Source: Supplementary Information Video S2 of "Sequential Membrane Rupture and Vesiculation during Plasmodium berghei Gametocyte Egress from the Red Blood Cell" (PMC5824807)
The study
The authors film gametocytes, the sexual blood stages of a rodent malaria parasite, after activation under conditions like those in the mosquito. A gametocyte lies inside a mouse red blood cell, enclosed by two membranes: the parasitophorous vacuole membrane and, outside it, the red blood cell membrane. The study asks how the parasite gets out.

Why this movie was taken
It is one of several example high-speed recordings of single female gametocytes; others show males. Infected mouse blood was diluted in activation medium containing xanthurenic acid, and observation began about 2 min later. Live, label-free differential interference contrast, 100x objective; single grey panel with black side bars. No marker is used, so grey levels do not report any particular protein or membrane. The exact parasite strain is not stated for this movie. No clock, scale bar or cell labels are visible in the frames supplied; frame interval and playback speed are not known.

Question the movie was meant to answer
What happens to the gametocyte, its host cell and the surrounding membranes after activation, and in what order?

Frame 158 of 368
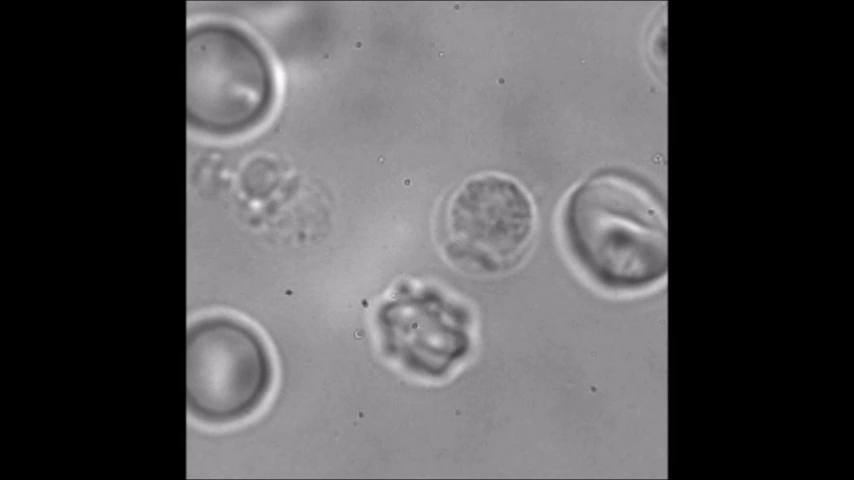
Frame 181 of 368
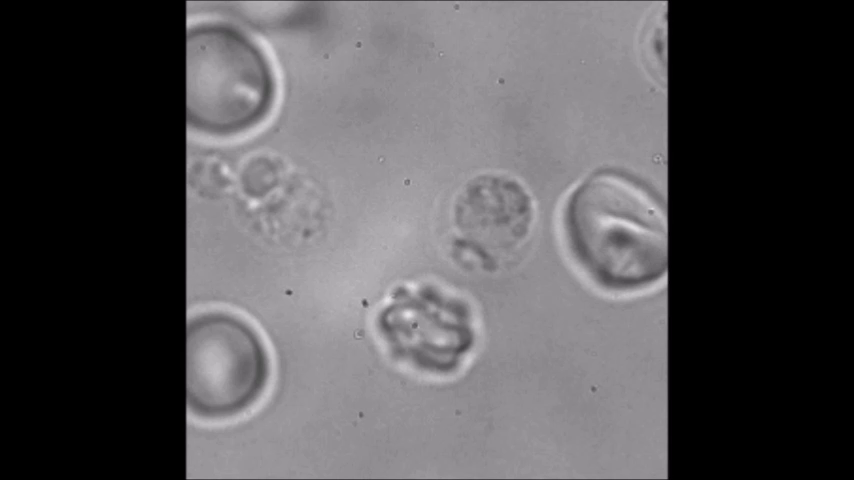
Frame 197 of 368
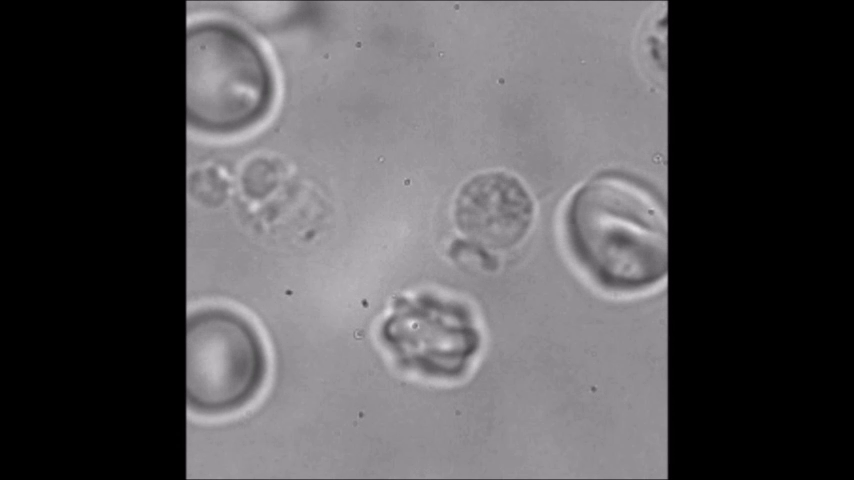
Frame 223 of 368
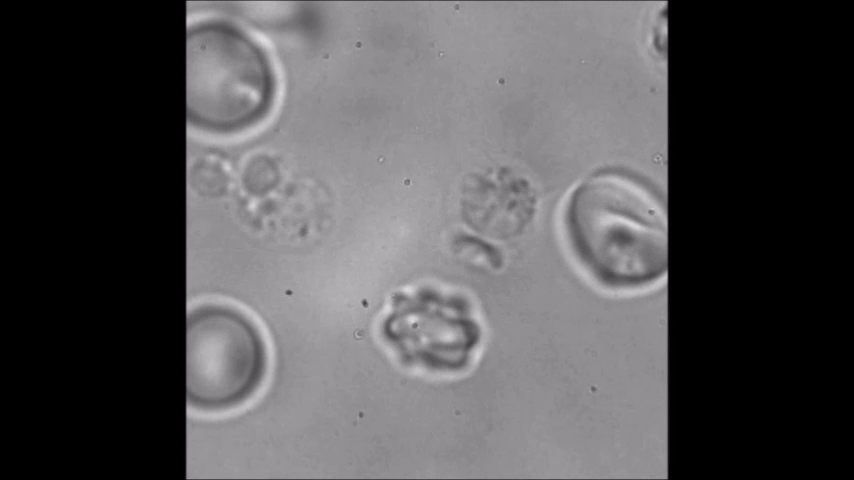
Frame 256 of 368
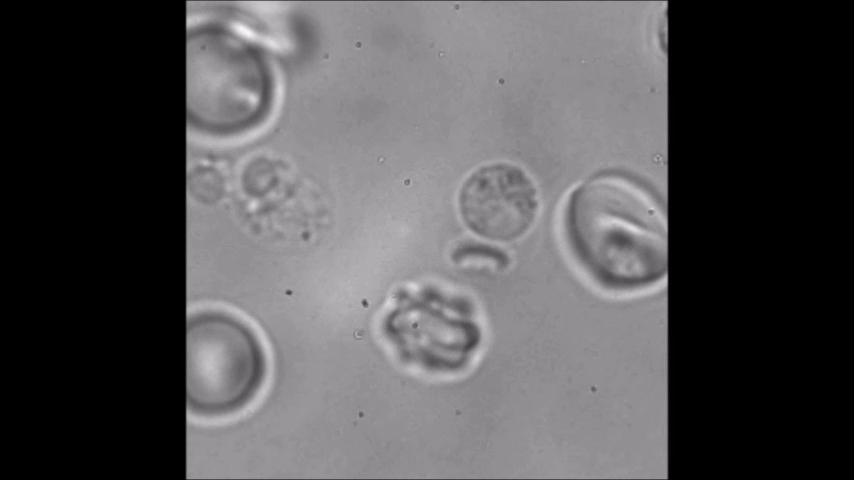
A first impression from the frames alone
The detached band curves away from the parasite, with its convex side facing it. Seen: from about 178 to 283 the dark arc bulges toward the parasite and its pale hollow faces away. A vacuole membrane simply peeled off a sphere would be expected to keep the parasite's curvature and be concave toward it. Inference: the sheet may have everted or curled outward, or resealed as a bowl-shaped vesicle, or it may be a separate lens of trapped host cytoplasm. Outward curling of the red cell membrane is known from merozoite egress; an equivalent for an inner membrane in a gametocyte would be worth knowing. The notes record the hollow's direction but do not draw this consequence.

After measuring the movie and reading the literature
Curved remnant bulges toward one escaping malaria parasite
In one filmed cell, a bent remnant left beside an escaping female malaria parasite keeps its bulging side toward the parasite; it is more likely a dense, collapsed cup-shaped body than a membrane sheet turned inside out, but this cannot be proved without labels.

What cannot be settled comes first: nothing is labelled and there is no focus stack, so whether the remnant is vacuole membrane, and whether it is closed, is untested.

What is seen, in one cell: as a female gametocyte slides out, a dark bent body stays behind and bows toward it. The fitted bend is convex to the parasite in 106 of 106 frames from 178 to 283 at two thresholds, radius 32-36 px against a gamete rim near 40-44 px. The chord is steady and the pale hollow turns with the body. The hollow outshines the parasite-side halo in 107 of 108 frames from 176, but in 0 of 16 frames at 160-175. A mild diagonal shading bias and focus drift affect its brightness, so brightness should not be read as depth.

The step to eversion is weak. No concave-to-convex flip was seen; the band already arches at 148-162 and faintly at 95-105. The authors label this cell's vacuole membrane as already vesiculated at the start, so there need not have been a sheet keeping the parasite's curve.

My own first argument also weakened. A lower rim had suggested a closed ring, but it tracks hollow brightness and deepens later, as a sidelobe could. In a simple bright-field model, a thin hollow closed cup fails to give a brighter concave side. A filled bowl gives it with a similar bend, and so does an open sheet about 0.1 µm thick, while a plain dome is too flat. A lone bilayer should be much fainter (inference). I therefore favour a compact bent body, most likely a strongly collapsed or dense-filled vesicle from the vacuole membrane, at 0.4. Bent residual host cytoplasm is 0.25, an everted open sheet 0.15, and red cell membrane 0.15. The last is kept alive by Fig 3d, which the authors compare with this movie and which shows a labelled oval within the opened host membrane of another cell.

None of five other movies showed this arc, though most are poor tests. The nearest paper is the source itself: Fig 1g prints the body, and its EM text describes a flattened vesicle. Cup shapes in deflated free vesicles are known from synthetic membranes. What remains new is only the measured orientation in one cell. Labelled vacuole and red cell membranes, imaged in three dimensions over many females, would settle what it is and whether the orientation is a rule.

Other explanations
1. Bent mass of residual dense host cytoplasm, no vacuole membrane needed: about 0.25. For: filled bowl fits; EM shows dark cytoplasm beside a male gametocyte. Against: a simple filled dome is too flat in the model (0.001-0.004 per px vs about 0.014-0.016), so it must be bent, not a plain lens.
2. Open vacuole-membrane sheet curled outward or everted: about 0.15. For: modelled sheet fits (bend 0.010-0.013); outward curling is described for the P. falciparum red cell membrane (cited). Against: no flip or rolling edge seen; authors label vesicles from time 0; the modelled sheet was 2 px (about 0.1 µm) thick, and a single bilayer is far thinner and should be much fainter (inference).
3. Folded or vesiculated red cell membrane: about 0.15. For: Fig 3d lower panel, which the legend compares with S2, shows a TER-119-positive oval at the far end of the open host membrane; the text says buckling is clearest in S2. Against: the body lies inside a still visible host outline at 158-206; the Fig 3d oval is rounded and at the far end, a different cell.
4. Bow wholly optical: about 0.03. Curvature holds across thresholds and focus change. Hollow brightness is partly optical.

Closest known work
PMC5824807 (source, opened, read in full): nearest. Same cell and body printed in Fig 1g; vacuole vesicles inside the host membrane; one flattened vesicle by EM. Left as new: only the measured orientation and bend of this one body. It cites P. falciparum work on flattened vacuole vesicles (its ref 2) and red cell membrane curling (refs 30, 31), which were not opened.
PMC12550850 (opened at passages): free deflated synthetic lipid vesicles become cup-like; no parasite.
PMC13183284 (opened at keyword passages, all Methods): P. falciparum vacuole membrane rupture; its results were not read, so overlap is not excluded.
PMC9441640 (title and opening only): membrane pouches in P. falciparum gametocytes.

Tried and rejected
Threshold artefact: rejected for 178-283. Splicing: no jump. Shading: no top-bottom bias, but a mild diagonal bias remains. Flip from concave to convex: looked for, not seen; the frame-150 fit had merged with the parasite and is not evidence. Closed-ring argument: withdrawn after the lower line was found to track hollow brightness. Thin hollow closed cup: came out against. Filled dome and symmetric ovals: do not reproduce the bend or the asymmetry. Dust-speck shear calibration and Hough circles were unusable. Eight searches (27-29, 34, 35, 37, 39) were in fact seven, and no returned title or opening reports cup orientation of a vacuole remnant.

